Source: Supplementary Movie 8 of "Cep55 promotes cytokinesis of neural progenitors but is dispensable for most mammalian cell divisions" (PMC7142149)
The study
The authors ask whether Cep55 and the ESCRT-III membrane-remodelling proteins are needed for abscission, the last step of division, when the thin intercellular bridge between two daughter cells is cut. They compare mice and cultured cells with and without Cep55.

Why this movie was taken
ESCRT-III proteins may be present only briefly, so fixed cells could miss them; live cells were therefore filmed. These are immortalized mouse tail tip fibroblasts with normal Cep55 (Cep55+/+). Green is mouse Chmp4B, an ESCRT-III subunit, fused to EGFP; magenta is SiR-tubulin, which labels microtubules, including those of the bridge. Overlap of the two looks whitish. Single merged panel, fluorescence microscope, 40x objective; stacks of 9 planes 1 µm apart were taken every 3 min. The printed clock runs from 0 to 144 min. Scale bar 10 µm. Any arrows were added by the authors.

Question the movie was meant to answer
Where is Chmp4B-EGFP while a fibroblast divides, and does it appear at the intercellular bridge at any time?

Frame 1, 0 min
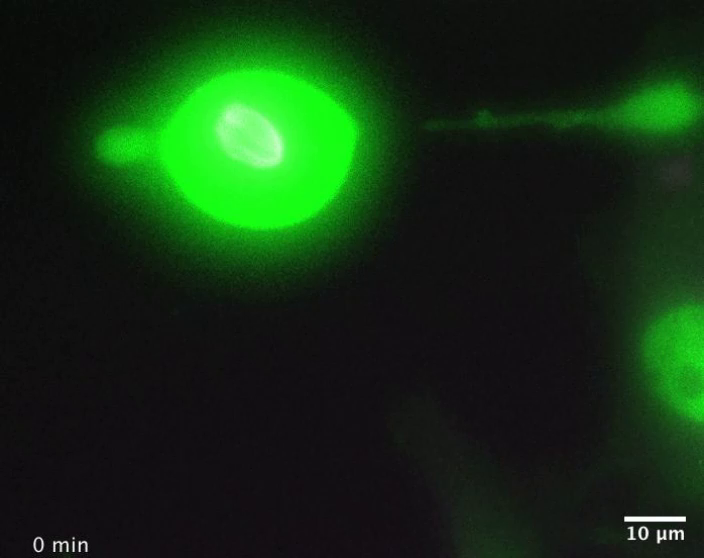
The fibroblast is in mitosis and has not begun to cleave. It has rounded up to roughly 30 µm across, and SiR-tubulin marks a compact, oval spindle about 13 µm long, bipolar in outline. This fits metaphase or slightly earlier, but chromosomes are unlabelled, so the exact stage is a guess. The stub on one side, and perhaps the thin beaded process across the gap, are probably remnants of the spread cell's extensions; neither is an intercellular bridge, since no daughters exist yet.

Chmp4B-EGFP fills the cytoplasm with no visible focus, as expected for a largely soluble, unassembled pool of subunits. The signal is saturated across the rounded cell, however, so small puncta on endosomes or at the spindle would be hidden.

From other work, after anaphase a contractile ring pinches the cell down to a microtubule-packed bridge with a midbody at its centre. In human cell lines, Cep55 there recruits ALIX and TSG101/ESCRT-I, which bring in ESCRT-III; Chmp4B then polymerises into membrane-constricting filaments beside the midbody, while spastin severs the microtubules and VPS4 remodels the polymer. This Cep55+/+ cell tests whether, and for how long, Chmp4B concentrates at the bridge when Cep55 is present.

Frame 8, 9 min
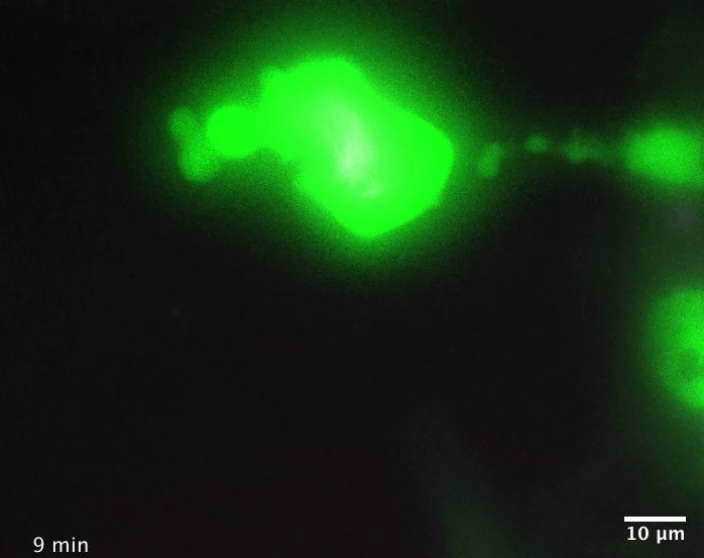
The fibroblast probably enters anaphase in this interval and begins to reshape its cortex for cleavage. Its spindle turns and moves toward the cell centre by 6 min. By 9 min SiR-tubulin forms a longer, narrower band, brightest near its middle, roughly 16 µm against 13 µm at the start. This fits spindle elongation with microtubules bundling between separating chromosomes, though the chromosomes themselves remain unseen.

The smooth cell outline becomes lobed between 6 and 9 min, with shallow indentations beside the spindle, perhaps the first contractile-ring ingression. In other cells, actomyosin contraction raises pressure and drives blebs where the cortex is weak, which could explain the rounded lobes. The cell body also shifts more than 10 µm toward the thin process, which breaks into beads; the trailing stub becomes a chain of swellings.

Chmp4B-EGFP still fills the cytoplasm and these protrusions, with no distinct focus. No bridge exists yet, so recruitment there remains untested.

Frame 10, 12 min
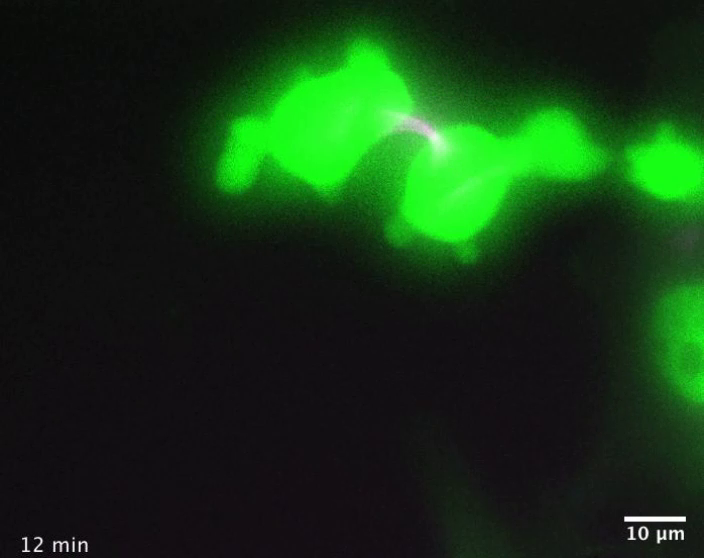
The fibroblast completes most of its furrowing within this 3 min interval. At 9 min it was one lobed body; by 12 min two rounded daughters, about 22 µm apart, are joined by a curved neck roughly 2 µm wide. The contractile ring has probably compressed the spindle midzone into this young bridge, because SiR-tubulin now forms a dense bundle through the neck that splays into both daughters. So rapid a cleavage supports anaphase being under way by 9 min. The neck lies off-centre beside a deep cleft, suggesting that the furrow cut in further from one side. Both daughters bleb, and one pushes a large lobe toward the beaded process, consistent with high cortical tension.

Chmp4B-EGFP remains cytoplasmic. Mid-bridge, tubulin dominates with no Chmp4B focus; the overlap at either end is probably daughter cytoplasm. This early absence is expected: in human cell lines, Chmp4B usually arrives late, shortly before abscission.

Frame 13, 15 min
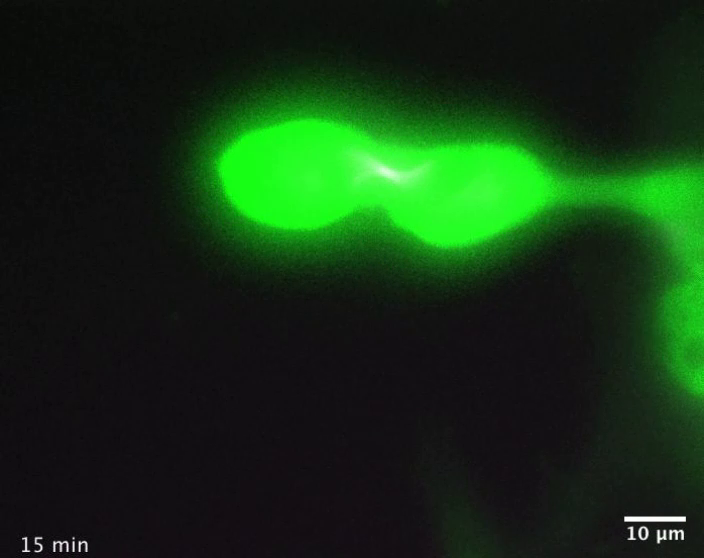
The daughters calm their cortex and begin to lengthen. In 3 min the blebs and terminal swellings are drawn back into two smooth ovals, whose centres are now about 28 µm apart, up from 22 µm. Cortical tension has probably evened out as the contractile phase ends. The beaded process beside one daughter is now a continuous strand reaching toward the neighbouring cell, as if cytoplasm has refilled it.

The outline between the daughters has widened to roughly 10 µm, yet SiR-tubulin still marks a tight waist with microtubules fanning into each daughter. The midzone bundle thus remains compact, so the daughters' cytoplasm probably bulges around or overlaps the bridge. Partial furrow regression would also widen the outline and cannot be excluded in this merged view.

The bundle now looks whitish, but cytoplasmic Chmp4B-EGFP overlaps it, so this is not evidence of recruitment. No discrete Chmp4B focus is visible, although the near-saturated signal could hide a weak one.

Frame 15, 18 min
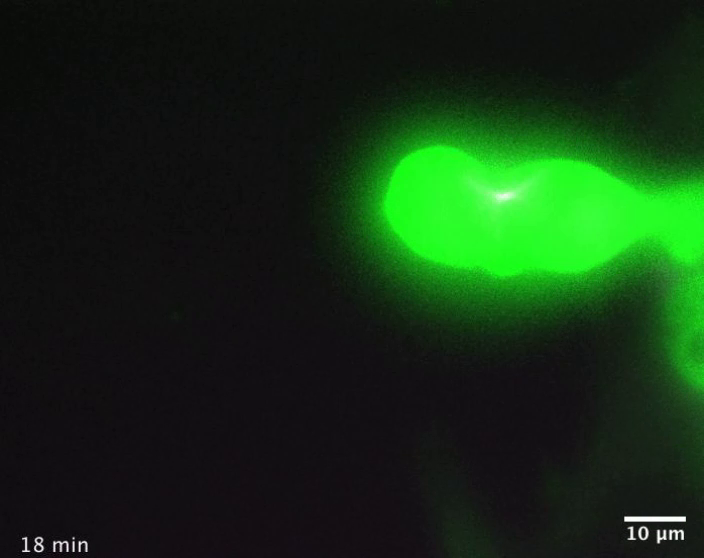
The paired daughters are hauled about 20 µm toward the neighbouring cell, while the nearby processes stay put, so this is real cell movement and not stage drift. The connecting strand shortens and thickens into a broad junction, and the far daughter follows. Probably the strand, still anchored at its far end, contracts or recoils while the rounded daughters adhere only weakly; active respreading along it could also contribute. Merging of cytoplasm with the neighbour cannot be judged here.

The daughters are squeezed together, their centres falling from about 28 to 21 µm apart. SiR-tubulin nonetheless condenses into a short, bright core a few micrometres long, with arms splaying into each daughter, consistent with a maturing midbody. A faint line runs from this core between the daughters, perhaps their apposed surfaces, which favours overlapping cytoplasm over furrow regression.

Chmp4B-EGFP stays diffuse. The whitish core follows the tubulin bundle, so it does not demonstrate recruitment.

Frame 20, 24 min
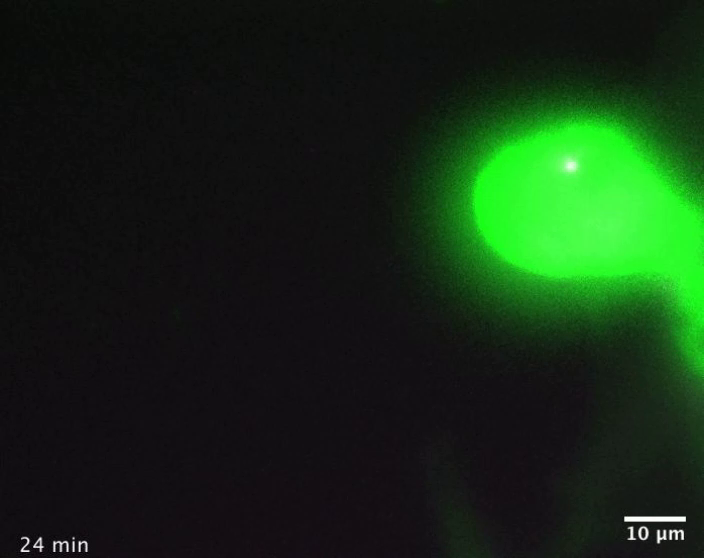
The daughters keep being drawn toward the neighbouring cell and now pile up, hiding the boundary between them. The trailing daughter's edge advances about 9 µm by 21 min and a further 5 µm by 24 min, so the pull is slowing. Meanwhile the junction toward the neighbour broadens, consistent with continued recoil of the strand or respreading along it.

The cleft disappears, but the SiR-tubulin core travels with the cells. It swings to an oblique angle at 21 min, then appears as a round spot about 2 µm across with no visible arms. The bridge has probably rotated toward the viewing axis, so its microtubules are seen nearly end-on; loss of the flanking microtubules is also possible. The persistent core favours a retained midbody, although furrow regression remains possible.

Chmp4B-EGFP remains diffuse. The spot is explained by bridge tubulin over bright cytoplasm, so it cannot be read as Chmp4B recruitment or as abscission.

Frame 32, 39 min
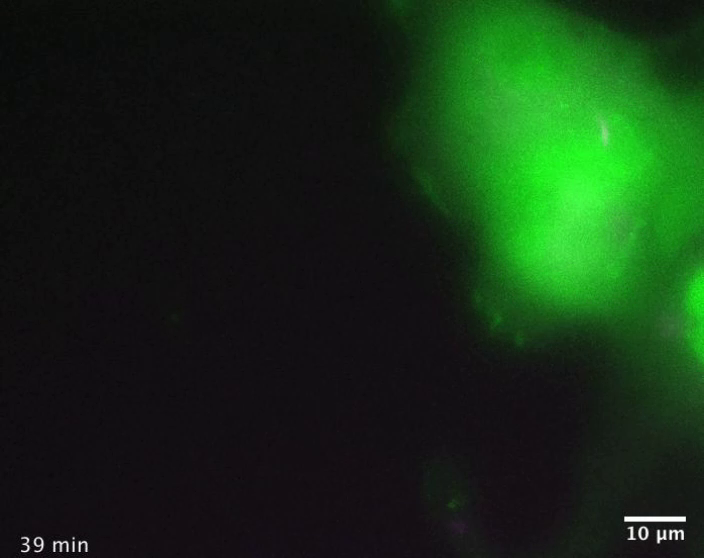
The daughters leave their rounded state and respread, as mitotic exit normally restores adhesion and protrusion. A thin, ruffled margin appears by 30 min and reaches over 10 µm beyond the cell body by 33 min, while a separate lobe pushes out opposite. By 36 min a flattened daughter can be told from a compact, brighter one, which itself spreads by 39 min. The bright link to the neighbour is lost by 30 min, arguing against lasting fusion.

The SiR-tubulin spot lengthens into a curved rod, about 4-5 µm long by 39 min, and turns steeply. This supports the end-on reading at 24 min: the spreading daughters probably tilt the bridge back into view. Its microtubules appear unsevered, and two distinguishable daughters make furrow regression less likely.

Chmp4B-EGFP dims, probably because flatter cells stack less cytoplasm, so a focus should now be easier to detect. None stands out at the bridge; the small spots at the spreading edge are probably ruffles or adhesion remnants.

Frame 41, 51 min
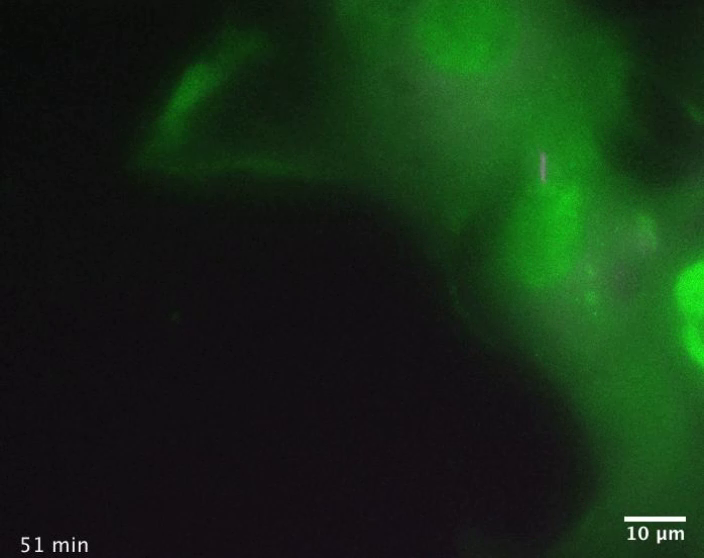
The daughters flatten and re-polarise while staying joined by an intact bridge. From one daughter a ruffled margin advances slowly at first, then rapidly after 45 min, becoming a thin, fan-shaped lamella with thick edges by 51 min, about 40 µm beyond its 42 min front. This is probably actin-driven spreading that pulls the pair apart. Two oval, brighter regions, about 35 µm apart, are probably the daughters' nuclei and the thicker cytoplasm around them; the bridge lies between them, making furrow regression still less likely.

SiR-tubulin in the bridge straightens into a rod about 5 µm long and under 1 µm wide, as tension between spreading daughters would produce. It shows no gap, so its microtubules appear unsevered.

Chmp4B-EGFP keeps dimming as the cells thin; the neighbour stays bright, arguing against bleaching alone. The rod now looks mostly tubulin, supporting the view that its earlier whitish tint was overlying cytoplasm. Small Chmp4B puncta near one nucleus, perhaps endosomes, lie away from the bridge, where no focus is detectable yet.

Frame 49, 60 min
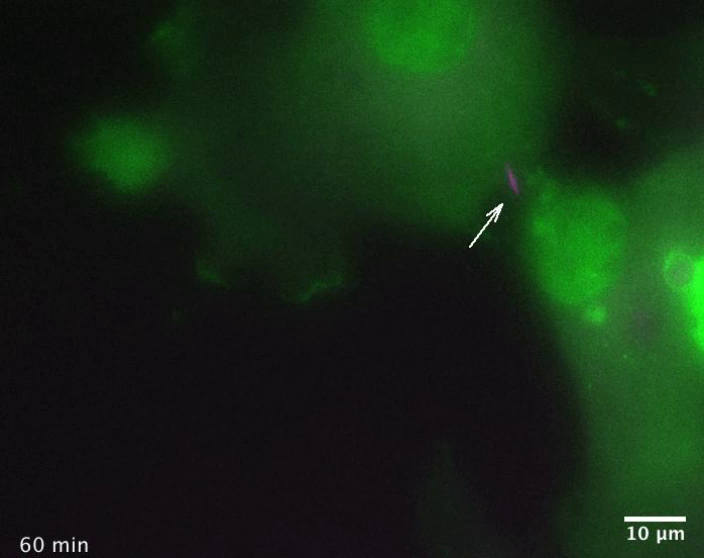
The daughters pull apart and leave the intercellular bridge spanning a clearer gap, but it is not yet cut. Their probable nuclei separate from about 35 to 44 µm. An opening appears between the cell bodies by 54 min and merges with the cell-free space by 57 min. One daughter's lamella breaks into ruffled lobes and spreads more than 10 µm along its free side, while its leading tip thickens into a mound, so traction probably continues but in changing directions.

The SiR-tubulin rod swings toward the line joining the daughters, as a bridge under tension would. It stays about 5 µm long with no clear gap, though its ends now taper, perhaps because microtubules are thinning beside the midbody.

With less cytoplasm overlying it, the arrowed bridge appears almost purely tubulin: Chmp4B-EGFP shows no focus there at 60 min, roughly 48 min after furrowing. The ring of Chmp4B by the neighbour, about 5 µm wide, is probably a bleb or large vacuole, unrelated to abscission.

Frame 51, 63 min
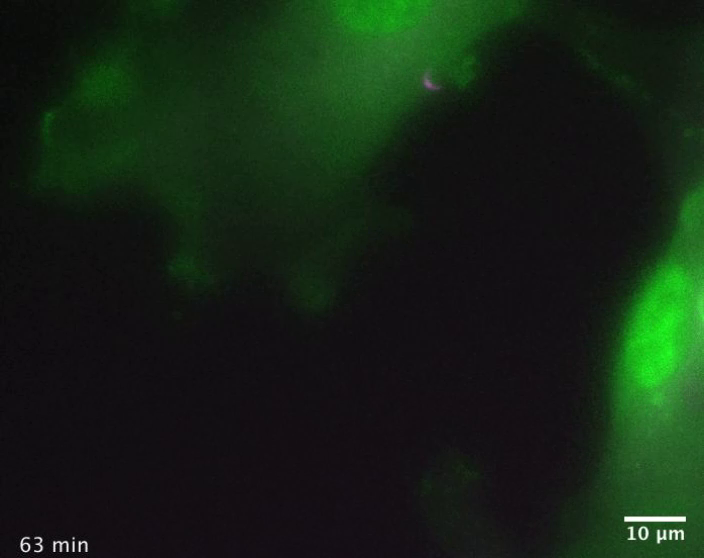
The daughters abruptly recoil from each other, and the bridge loses its tension. In 3 min their probable nuclei go from about 44 to 70 µm apart, opening a wide cell-free gap, while nearby processes and lamella tips stay put. One daughter, recognisable by the small Chmp4B spot beside it, moves about 19 µm toward the neighbour and becomes narrower and brighter, as contracting cytoplasm would.

The SiR-tubulin rod is carried about 20 µm with the other daughter and curls into a 3-4 µm crescent at its edge. A straight rod turning slack suggests that its attachment to the departing daughter gave way, by abscission or mechanical rupture. Loss of cell-cell adhesion, with a thin unlabelled membrane tether paying out, could look the same, so cutting is not proven.

The crescent's paler part may be overlying cytoplasm. The diffuse Chmp4B-EGFP tuft beside it, absent from the rod at 60 min, is probably retracted cytoplasm at the bridge end; recruitment remains unproven, and a brief focus could fall between frames.

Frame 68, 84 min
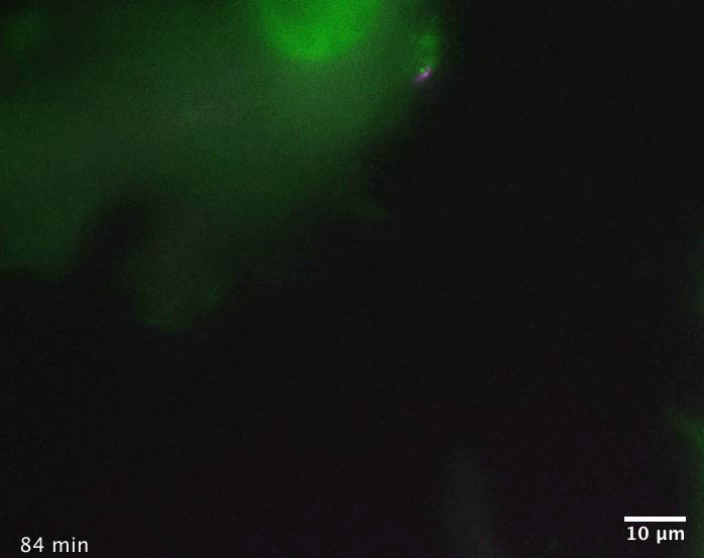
Chmp4B-EGFP now concentrates at the bridge remnant, the first credible sign of recruitment in this cell. The SiR-tubulin crescent first straightens beside the retained daughter, with no clear focus on it through 69 min. By 72 min it is a spot about 1.4 µm across, through compaction or tilting end-on, and a Chmp4B focus already stands out on it. The focus brightens to a first peak at 78-81 min, and at 84 min sits as a weaker punctum nearer one end of a tubulin rod about 3 µm long. It persists when the rod lengthens again, so end-on viewing alone does not explain it. This fits ESCRT-III assembling beside the midbody about an hour after furrowing. The neighbouring Chmp4B tuft persists, so chance overlap remains possible, but a focus this sharp is harder to explain by diffuse cytoplasm.

The sister flattens briefly, then migrates out of view by 75 min, while the remnant shifts only 1-2 µm. That strengthens the case for uncoupling, and the authors' legend likewise places the focus they arrow at 78 min after abscission, although a thin, slack tether could persist. If it does, Chmp4B may be preparing the cut; if not, it may be acting at a second cut or resealing the membrane.

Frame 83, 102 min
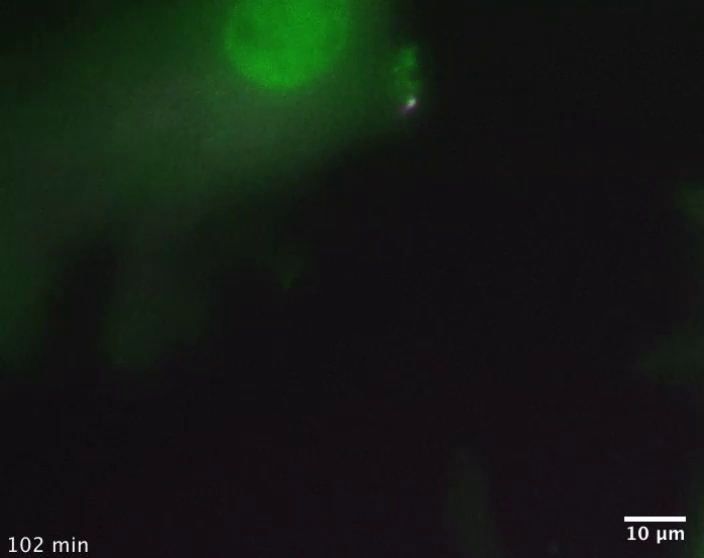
Chmp4B-EGFP stays concentrated at the bridge remnant, so its recruitment now looks sustained rather than momentary. The punctum regains its brightness as a compact whitish focus about 1 µm across by 90 min, and it stays nearer one end of the SiR-tubulin signal through 102 min. The tuft beside it breaks into beads and changes shape, yet the focus travels about 5 µm with the tubulin, mostly after 90 min. That weakens the case for chance overlap with cytoplasm.

The tubulin keeps a length of about 3 µm, apart from a slight dip at 90 min, with about 2 µm on one side of the focus and 1 µm on the other. No progressive microtubule loss is therefore evident. An ESCRT-III assembly at one side of the midbody would fit this asymmetry, as would a tilted bridge, but the midbody itself is unlabelled.

The remnant follows the retained daughter, whose probable nucleus moves similarly, so it is still attached there. A faint thread at 93 min leaves the cell edge nearby, but not clearly from the remnant, and may be a retraction fibre. Chmp4B could be acting on the remaining attachment or persisting after a cut; no new severing is visible.

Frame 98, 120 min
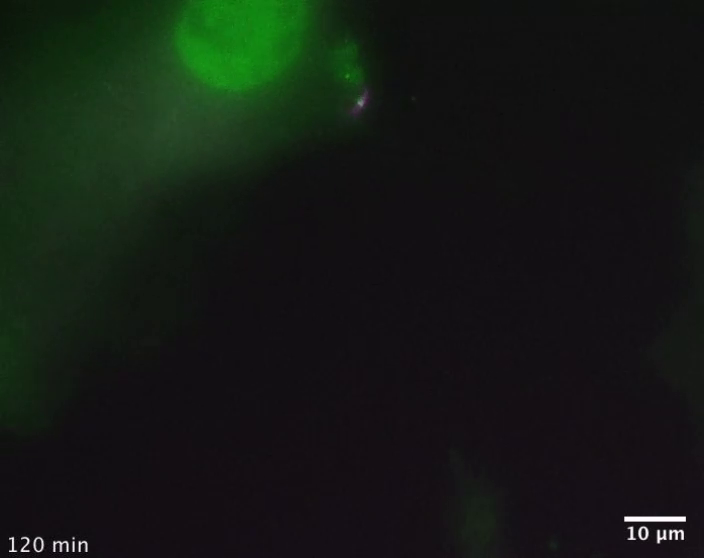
Chmp4B-EGFP persists at the bridge remnant, now nearly 50 min after it first appeared, and its position looks more midbody-like. At 102 min the focus sat nearer one end of the SiR-tubulin signal. From about 108 min tubulin extends more than 4 µm in all, with about 2 µm or more on each side of the focus, and at 120 min the focus is still near its middle. The remnant probably tilted back into view, so the earlier one-sidedness may have been orientation rather than a one-sided ESCRT-III assembly. The focus fades by about 40% by 108 min, stays dim through 117 min and recovers partly by 120 min. Because the fading coincides with the rod lengthening, it may reflect tilt or focus rather than ESCRT-III turnover.

The retained daughter withdraws its broad lobes and moves away from the gap, its nucleus shifting about 8 µm. The remnant follows by about 8 µm, so it remains attached there; no second severing is visible. From 111-114 min a faint speck carrying both tubulin and Chmp4B signal lies where the remnant was at 102 min, perhaps a shed bridge fragment or debris. Sustained Chmp4B fits continued work on that attachment, or a polymer outlasting an earlier cut.

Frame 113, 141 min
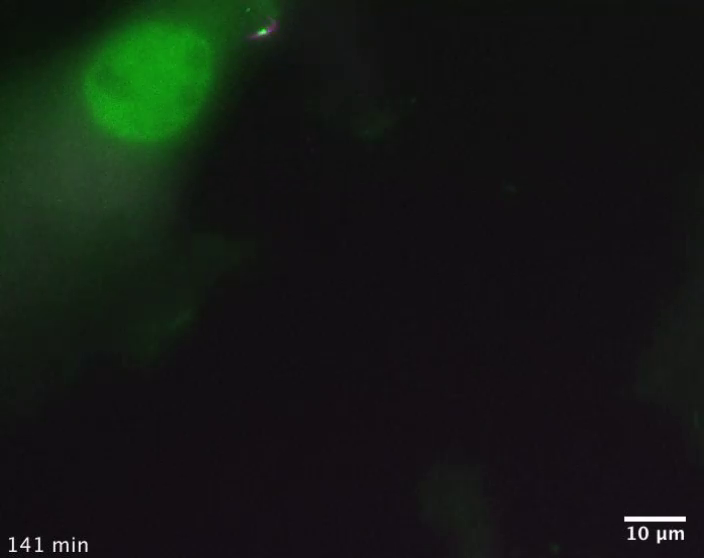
Chmp4B-EGFP not only stays at the midbody-like remnant but becomes brighter there, more than an hour after it first appeared, so this is not a brief flash before a visible cut. The focus gains most between 123 and 129 min and by 141 min is about twice as strong, above its surroundings, as at 120 min. Added subunits could explain this, but the remnant also changes tilt and its tubulin does not brighten in step, so assembly and better focus or alignment cannot be fully separated. SiR-tubulin still flanks the focus on both sides in a bent rod about 5 µm long, which is easier to reconcile with slack than with tension. No further severing is visible. Chmp4B could be working on a remaining attachment, but a polymer in a midbody remnant left by an earlier cut now seems at least as likely; the absent sister prevents a decision.

The retained daughter migrates and turns, carrying the remnant about 20 µm while its nucleus moves about 17 µm in a different direction. The remnant stays roughly 20 µm from the nucleus but swings around it, so it probably rides on the cell edge. The speck at the old site does not move, consistent with shed material or debris on the substrate.

Dark patches inside the sharply bounded, Chmp4B-rich oval resemble nucleoli, strengthening its identification as the nucleus. Faint ruffled margins suggest renewed protrusion.

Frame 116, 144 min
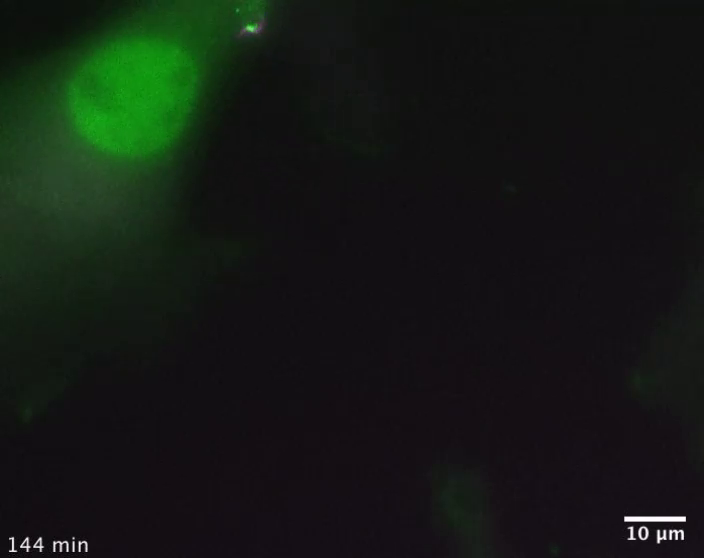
Chmp4B-EGFP is still concentrated at the midbody-like remnant as the movie ends, more than an hour after it first became credible there, and no new severing is seen. The SiR-tubulin rod folds from a shallow bend into a V around the focus, about 4-5 µm across, as a slack structure on a moving cell edge could. The nucleus moves nearly 4 µm while the remnant moves about 2 µm roughly the same way, so it stays with the retained daughter. A small Chmp4B punctum nearby, perhaps an endosome, keeps pace with it. The earlier ruffles fade, and a faint edge spot appears farther out, suggesting continued margin remodelling.

For this Cep55+/+ cell, Chmp4B is diffuse through furrowing and early bridge life, then accumulates roughly an hour after furrowing and persists. Because the abrupt recoil at 60-63 min preceded the visible focus, the movie supports recruitment but does not show that Chmp4B made the cut.

